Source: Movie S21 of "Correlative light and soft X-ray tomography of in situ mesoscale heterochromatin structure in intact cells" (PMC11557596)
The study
The authors combine light microscopy with cryo-soft X-ray tomography, which needs no labels, to examine heterochromatin (densely packed chromatin) in intact, hydrated human mammary fibroblasts (HMF3A line), and compare it with polymer simulations.

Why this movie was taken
It is a light-microscopy companion to the X-ray data, showing a living nucleus. The HMF3A cell overexpresses GFP-HP1α (green, a heterochromatin protein) and dsRed-TRF1 (red, a telomere protein). No drug treatment is mentioned. It is a single panel, described as a 60 min live-cell video shown in 3D; part of the change between frames could therefore come from a turning viewpoint. The frame interval is not given, and no clock or scale bar is visible in the two frames checked.

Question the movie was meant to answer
How are the HP1α-marked and TRF1-marked regions arranged in three dimensions in a living nucleus, and what happens to them during filming?

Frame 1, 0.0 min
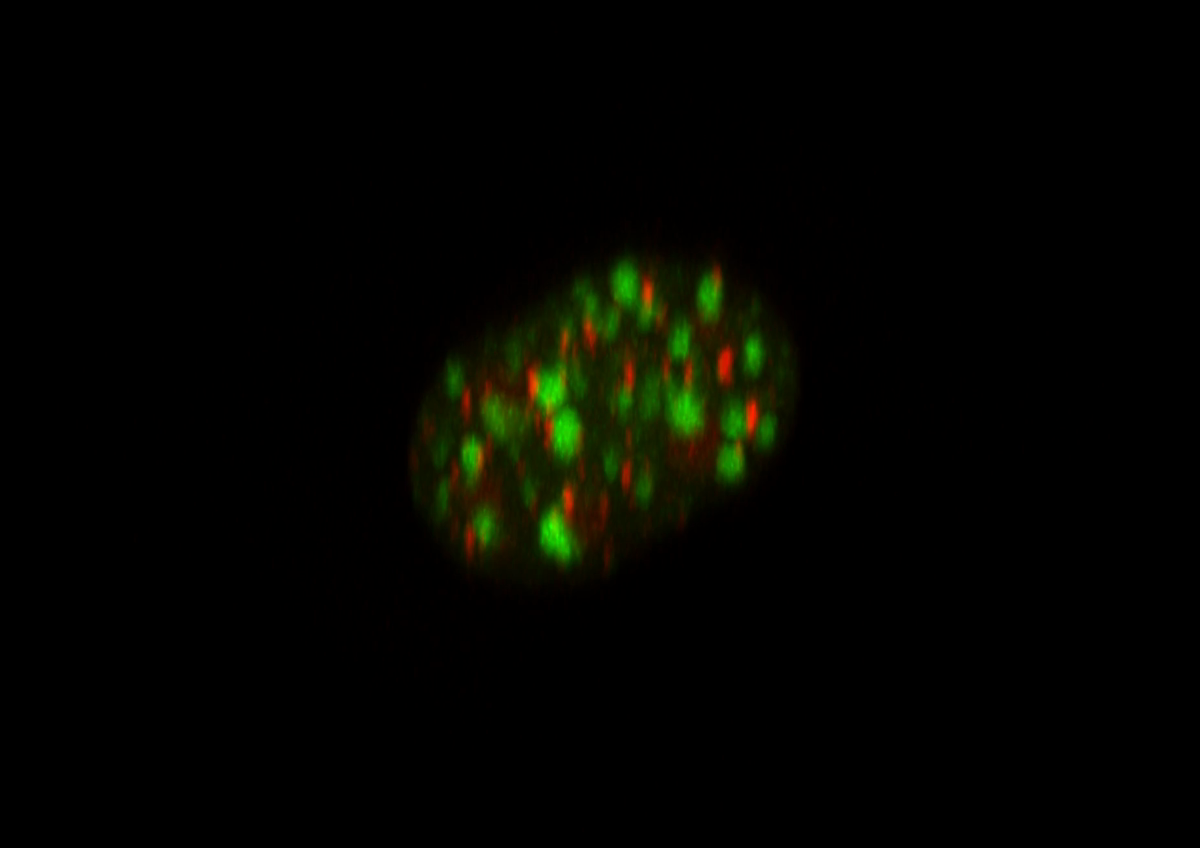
This is the interphase nucleus of a living human fibroblast, with much of its dense heterochromatin gathered around nucleoli. In other work, HP1α dimers bridge nucleosomes carrying trimethylated H3K9 (PMC11930357), helping to keep repeat-rich DNA compact and mostly silent while individual HP1α molecules exchange. TRF1 binds the TTAGGG repeats of telomeres as part of shelterin and so marks chromosome ends.

At the start, HP1α fills about three dozen domains over a weak nucleoplasmic pool. TRF1 forms smaller foci, many beside HP1α domains and others alone, plus a faint haze in rounded, HP1α-poor patches. The companion movie shows this same nucleus face-on with bright field, where those patches are its nucleoli. About half of the HP1α domains in that view sit at a nucleolar edge, among them the large central domain, the large low one and a dimmer crescent. The haze is probably overexpressed TRF1 held in nucleoli, as reported for the related TRF2 (PMC5582526).

Vertical elongation of every focus is axial blur, so overlap can mislead: two large HP1α domains that seem to touch are a full domain width apart face-on. Two TRF1 foci near the upper edge start about three focus widths apart. Resolved foci are fewer than the 92 telomeres expected in a diploid G1 cell, probably through clustering, dimness or overlap.

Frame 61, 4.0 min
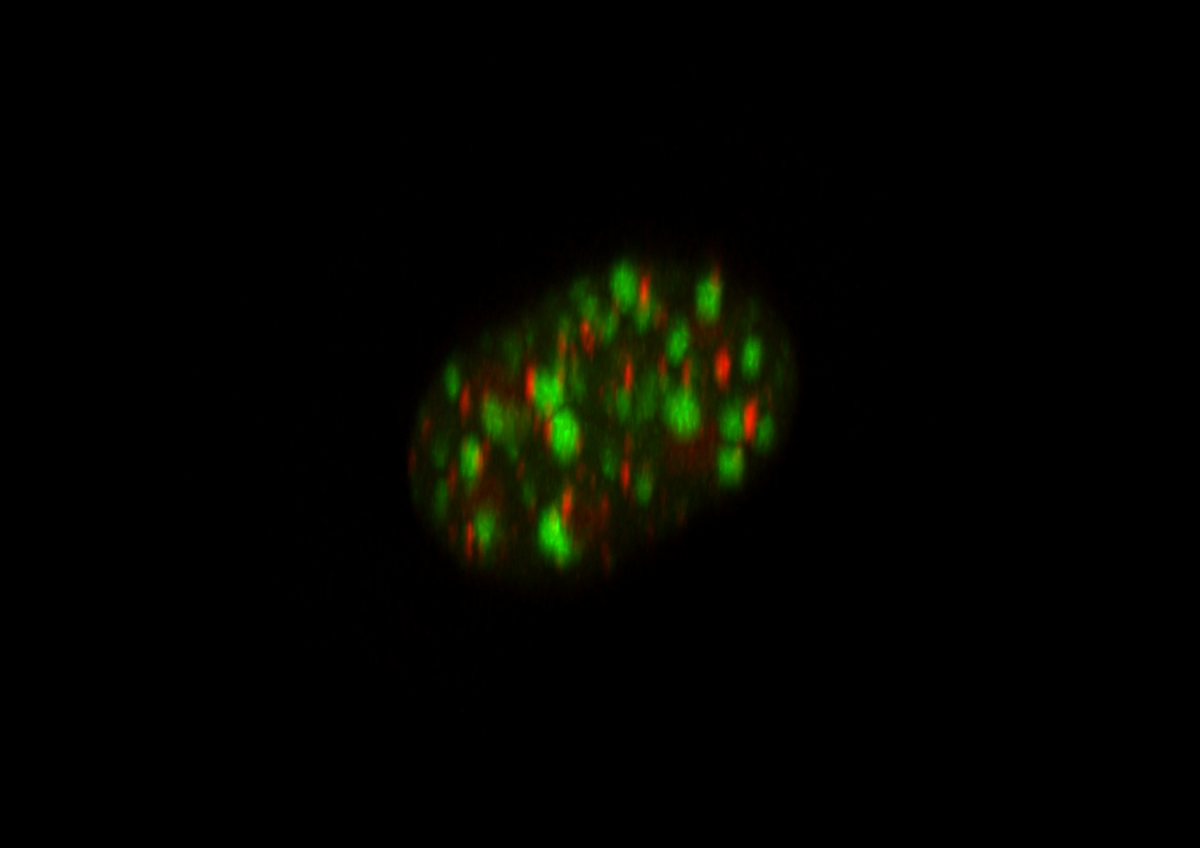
Over these four minutes the nucleus holds its arrangement: each large HP1α domain can be followed throughout, with no clear fusion, splitting or loss, and TRF1 foci keep the same HP1α neighbours. Most foci of both markers shift slightly in the same direction, with no measurable turning, so the nucleus moves as a body rather than its chromosomes moving independently. In the companion bright-field view, debris beside the cell stays in place while the nucleus shifts, so stage drift is the less likely cause.

In other work, interphase loci jiggle within small territories because chromatin is a long, crowded polymer with attachments to the lamina and nucleoli. That constraint probably also holds these domains in place. HP1α turnover would stay invisible without bleaching a small region and watching it refill. Small changes in TRF1 focus width and brightness remain within the scatter between successive volumes.

The nucleoli keep their TRF1 haze and their HP1α borders, including the large central domain lying against one of them.

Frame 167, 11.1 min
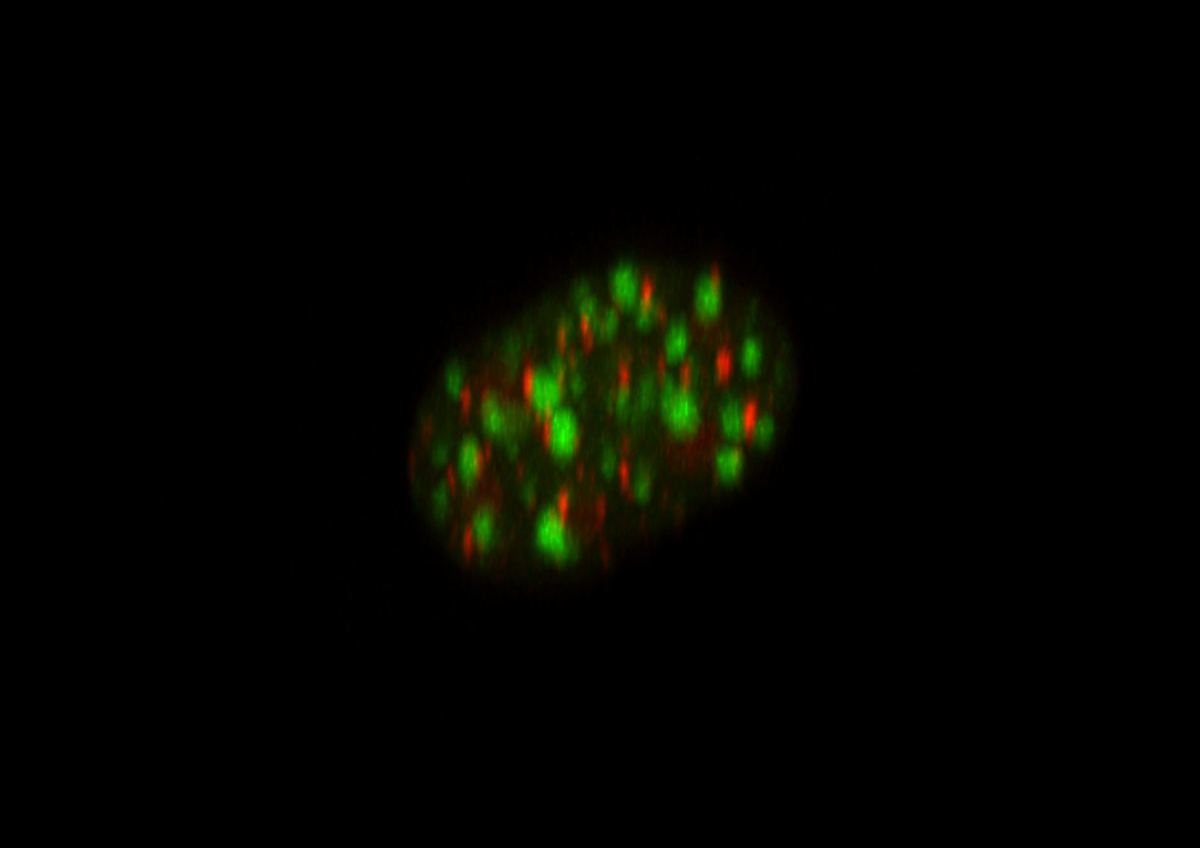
The nucleus keeps its layout through 11 minutes: every large HP1α domain is still present and separate, and each bright TRF1 focus keeps its neighbours. The overlapping pair of large HP1α domains cannot serve as a test of coalescence. Face-on, at the same times, a gap of about one domain width with only nucleoplasmic HP1α signal separates them, one at a nucleolar edge and the other off it, so their contact here is projection. In mouse fibroblasts, heterochromatin foci behave more like collapsed polymer globules than liquid HP1 droplets (PMC7163299), and the steady outlines here are compatible with that.

Displacements are small and mostly back and forth, as expected of tethered chromatin, and the nucleus barely turns. They are not identical everywhere: in the last one-minute step, the central TRF1 focus moves further than the HP1α domains around it, while the focus beside the uppermost large domain moves slightly the opposite way. Some local telomere jiggling is probably superimposed on the shared drift, but the central shift must persist to count as real movement. The nucleoli keep their TRF1 haze.

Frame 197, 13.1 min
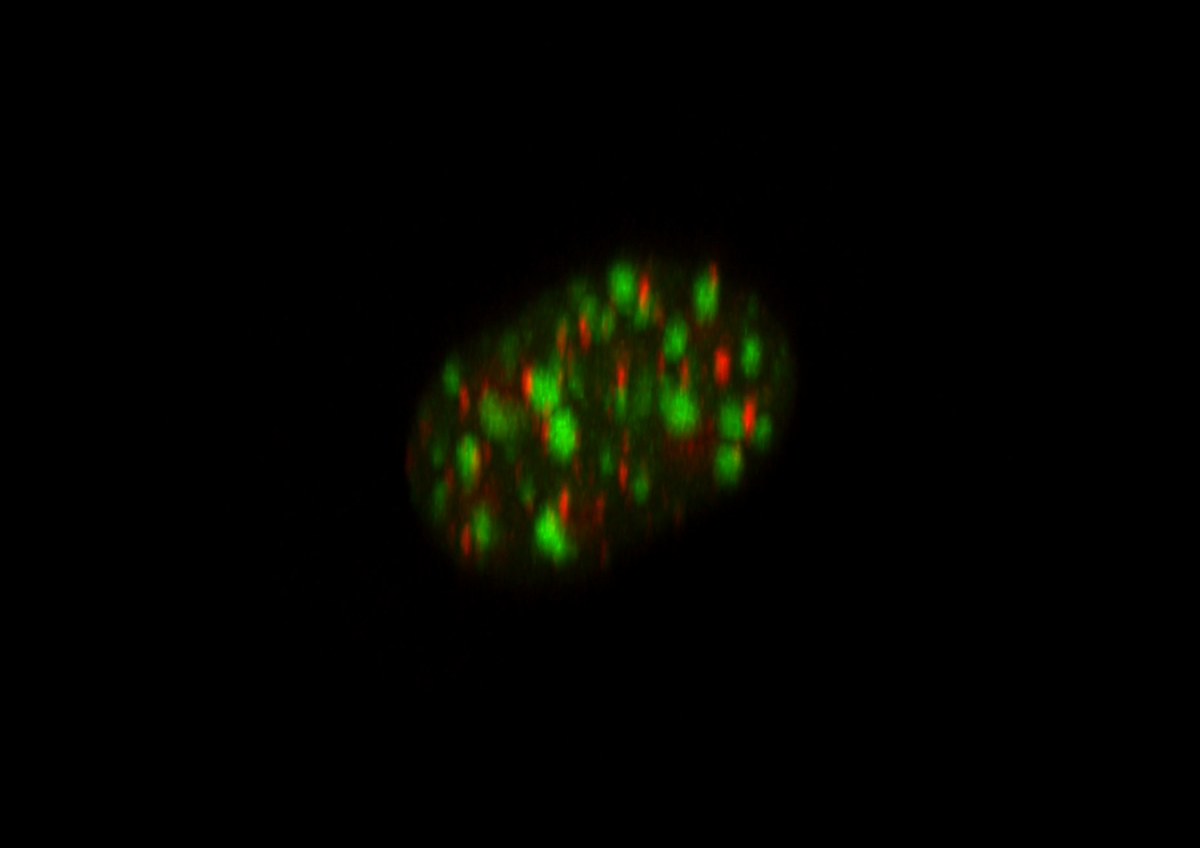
The nucleus again keeps its overall layout, with little turning. The dimmer HP1α region beside the overlapping pair looks broader and more even from 12 to 13 min, because the signal of its faint extension comes closer to that of its main body. The companion view identifies this region as a crescent of heterochromatin lying along the edge of a nucleolus, and face-on the crescent keeps its shape over the same minutes. The broadening here is therefore more likely a small change in depth or overlap along the blurred axis than a reorganisation, and it is not a fusion.

A TRF1 focus on the flank of the elongated HP1α domain, which borders another nucleolus, overlaps that domain slightly more, probably through local chromatin jiggling or projection; it does not show a telomere entering heterochromatin. The central TRF1 focus remains against its small HP1α partner and wanders only slightly, so it shows no sustained departure and probably remains tethered. Most other foci share a small drift.

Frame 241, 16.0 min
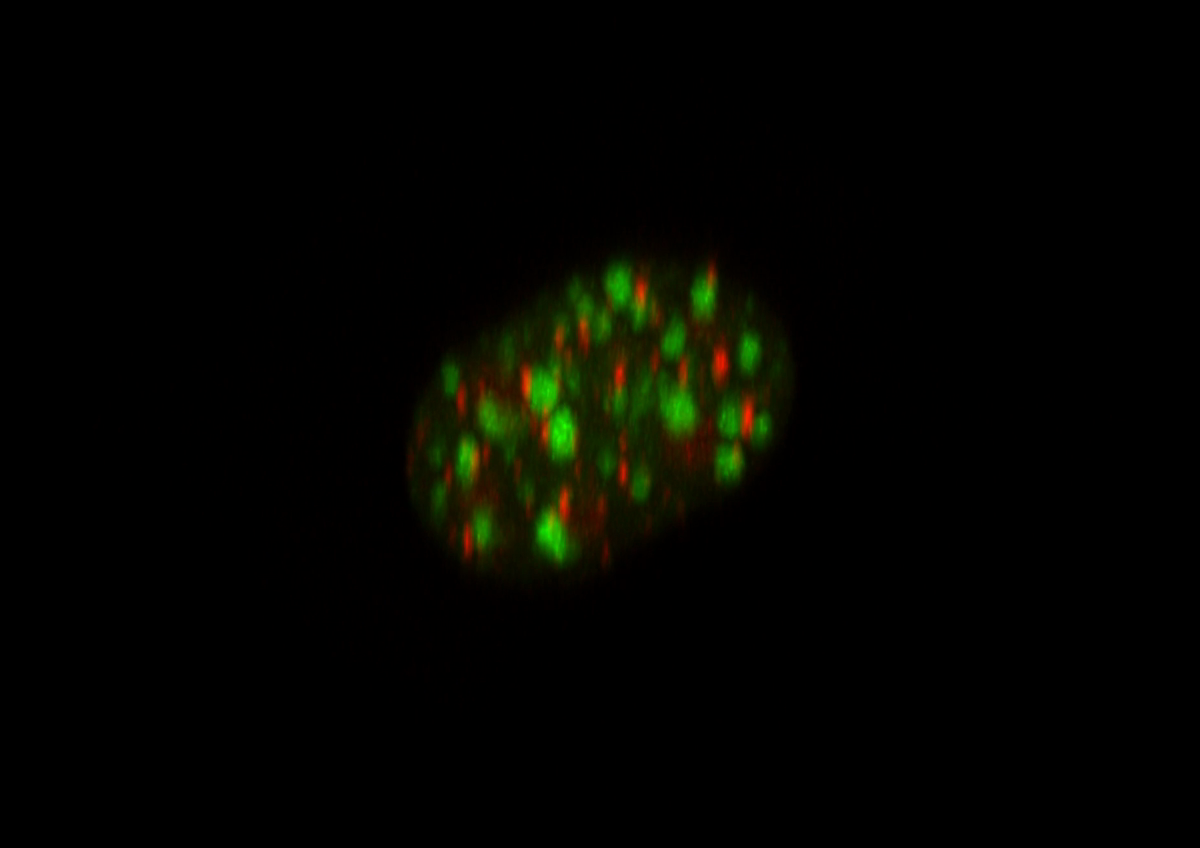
The nucleus turns slightly, by about half a degree, carrying its chromatin as a connected body. Foci along its upper edge shift one way while several along the lower edge shift the opposite way, with local spacing preserved. The face-on companion view shows the same small rotation, so the nucleus itself turned and the viewpoint did not. Such motion means that opposing shifts of single telomeres are weak evidence for independent jiggling.

The HP1α crescent beside the overlapping pair stays broad through 14 min and by 16 min is again a compact body with a dimmer extension. This quick reversal argues against fusion, and since the face-on crescent keeps its outline along the nucleolus, a small shift in depth or overlap remains the simplest reading; HP1α redistribution is not excluded.

Elsewhere, TRF1 foci keep their HP1α neighbours, including the central focus and its small partner. The telomere overlapping the elongated HP1α domain stays at its flank, consistent with peripheral association or projection.

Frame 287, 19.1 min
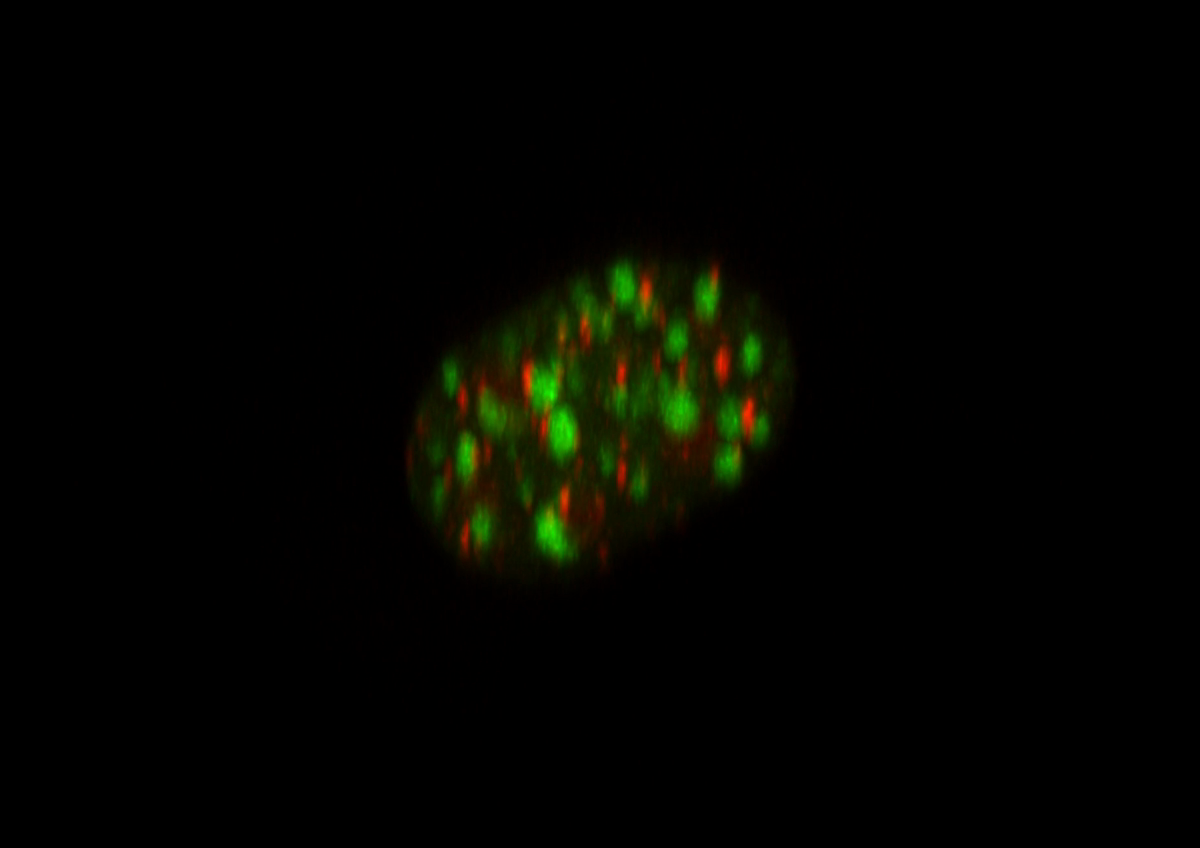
The nucleus turns as one body by about a degree, in the opposite sense to its small turn just before, so it is rocking rather than rotating steadily. HP1α domains and telomeres along the upper edge shift one way while several foci low in the nucleus shift slightly back, and the layout is carried along unchanged. The companion face-on view records the same angle, and the debris beside the cell does not move with it, so this is nuclear rotation rather than a viewpoint change. In other cells the cytoskeleton turns nuclei through their envelope; it probably does here too, but the movie does not report the force.

The overlapping HP1α pair stays distinct, and the central TRF1 focus keeps its partner. The perinucleolar HP1α crescent looks uneven, with a brighter body and a dim extension. TRF1 foci near the upper margin vary in brightness only within their usual scatter between volumes, so none has appeared or been lost. The nucleoli keep their TRF1 haze.

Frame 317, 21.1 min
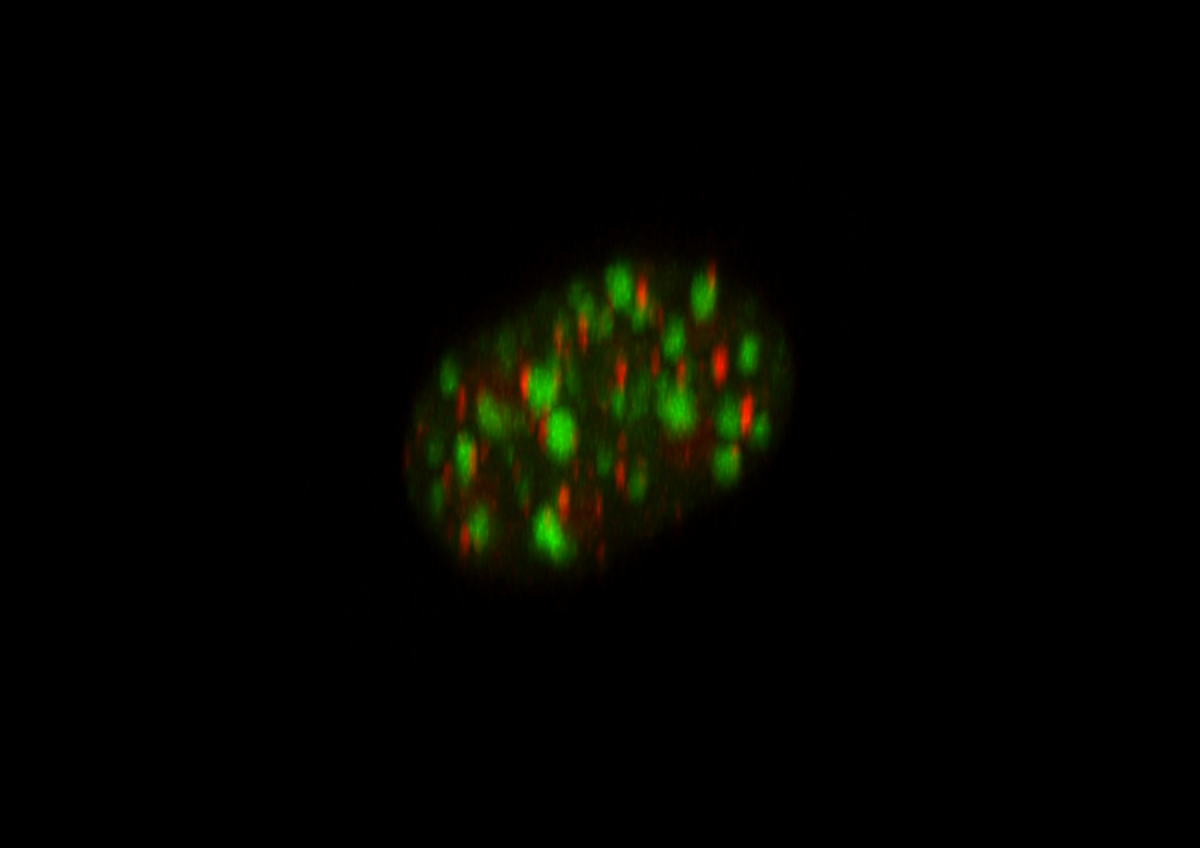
The nucleus keeps its compartment layout for another two minutes while drifting sideways and turning slightly back, by about a third of a degree. Upper HP1α domains and telomeres shift together more than those low in the nucleus, a gradient that a small back-turn added to shared drift would give. The face-on view shows the same back-turn, so the rocking continues and needs no independent movement of chromosomes.

HP1α domains stay separate, and the central TRF1 focus remains against its small HP1α partner. TRF1 foci near the upper margin keep their places and brightness within the usual scatter.

The large central HP1α domain, which lies against a nucleolus, looks slightly less round, but the signal of its dim side lobe relative to the main body stays within the variation seen before. HP1α spreading along new chromatin cannot be concluded. The pair stays distinct, with its apparent contact still due to projection.

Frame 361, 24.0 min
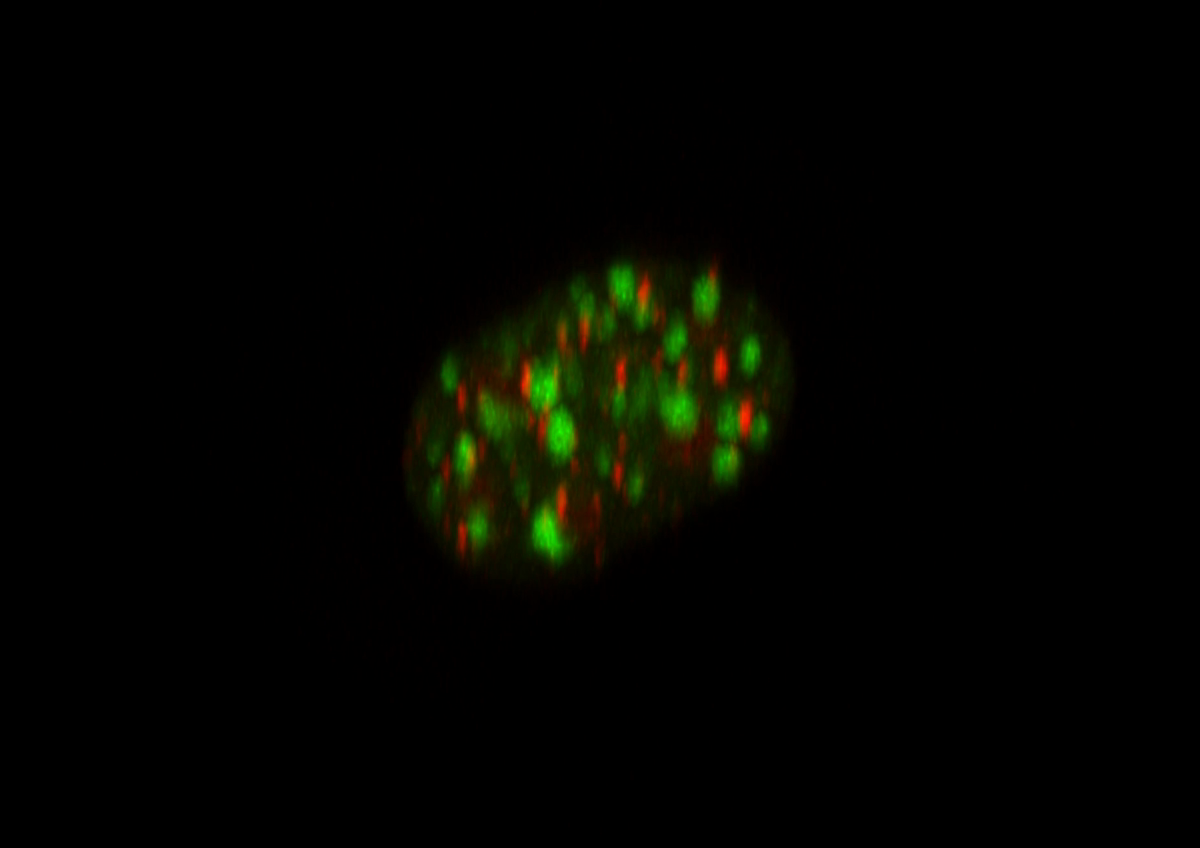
The nucleus keeps its compartments in place while turning again, by about 0.7 degree and in the same sense as at 16–19 min. Domains and telomeres along the upper margin shift one way, those low in the nucleus shift back, and foci at the two ends move slightly in opposite directions. The companion view shows the same angle face-on, so the nucleus turns in the plane of the cell and the viewpoint is fixed. Cytoskeletal forces on the envelope could drive it.

The large central HP1α domain and its faint shoulder keep their proportions, so there is no sign of HP1α spreading.

The perinucleolar HP1α crescent beside the overlapping pair looks broad and even again at 24 min, without a matching change face-on. Such recurrences fit small shifts along the blurred depth axis better than fusion of neighbouring chromatin. The overlapping pair stays distinct, and the central TRF1 focus keeps its HP1α partner.

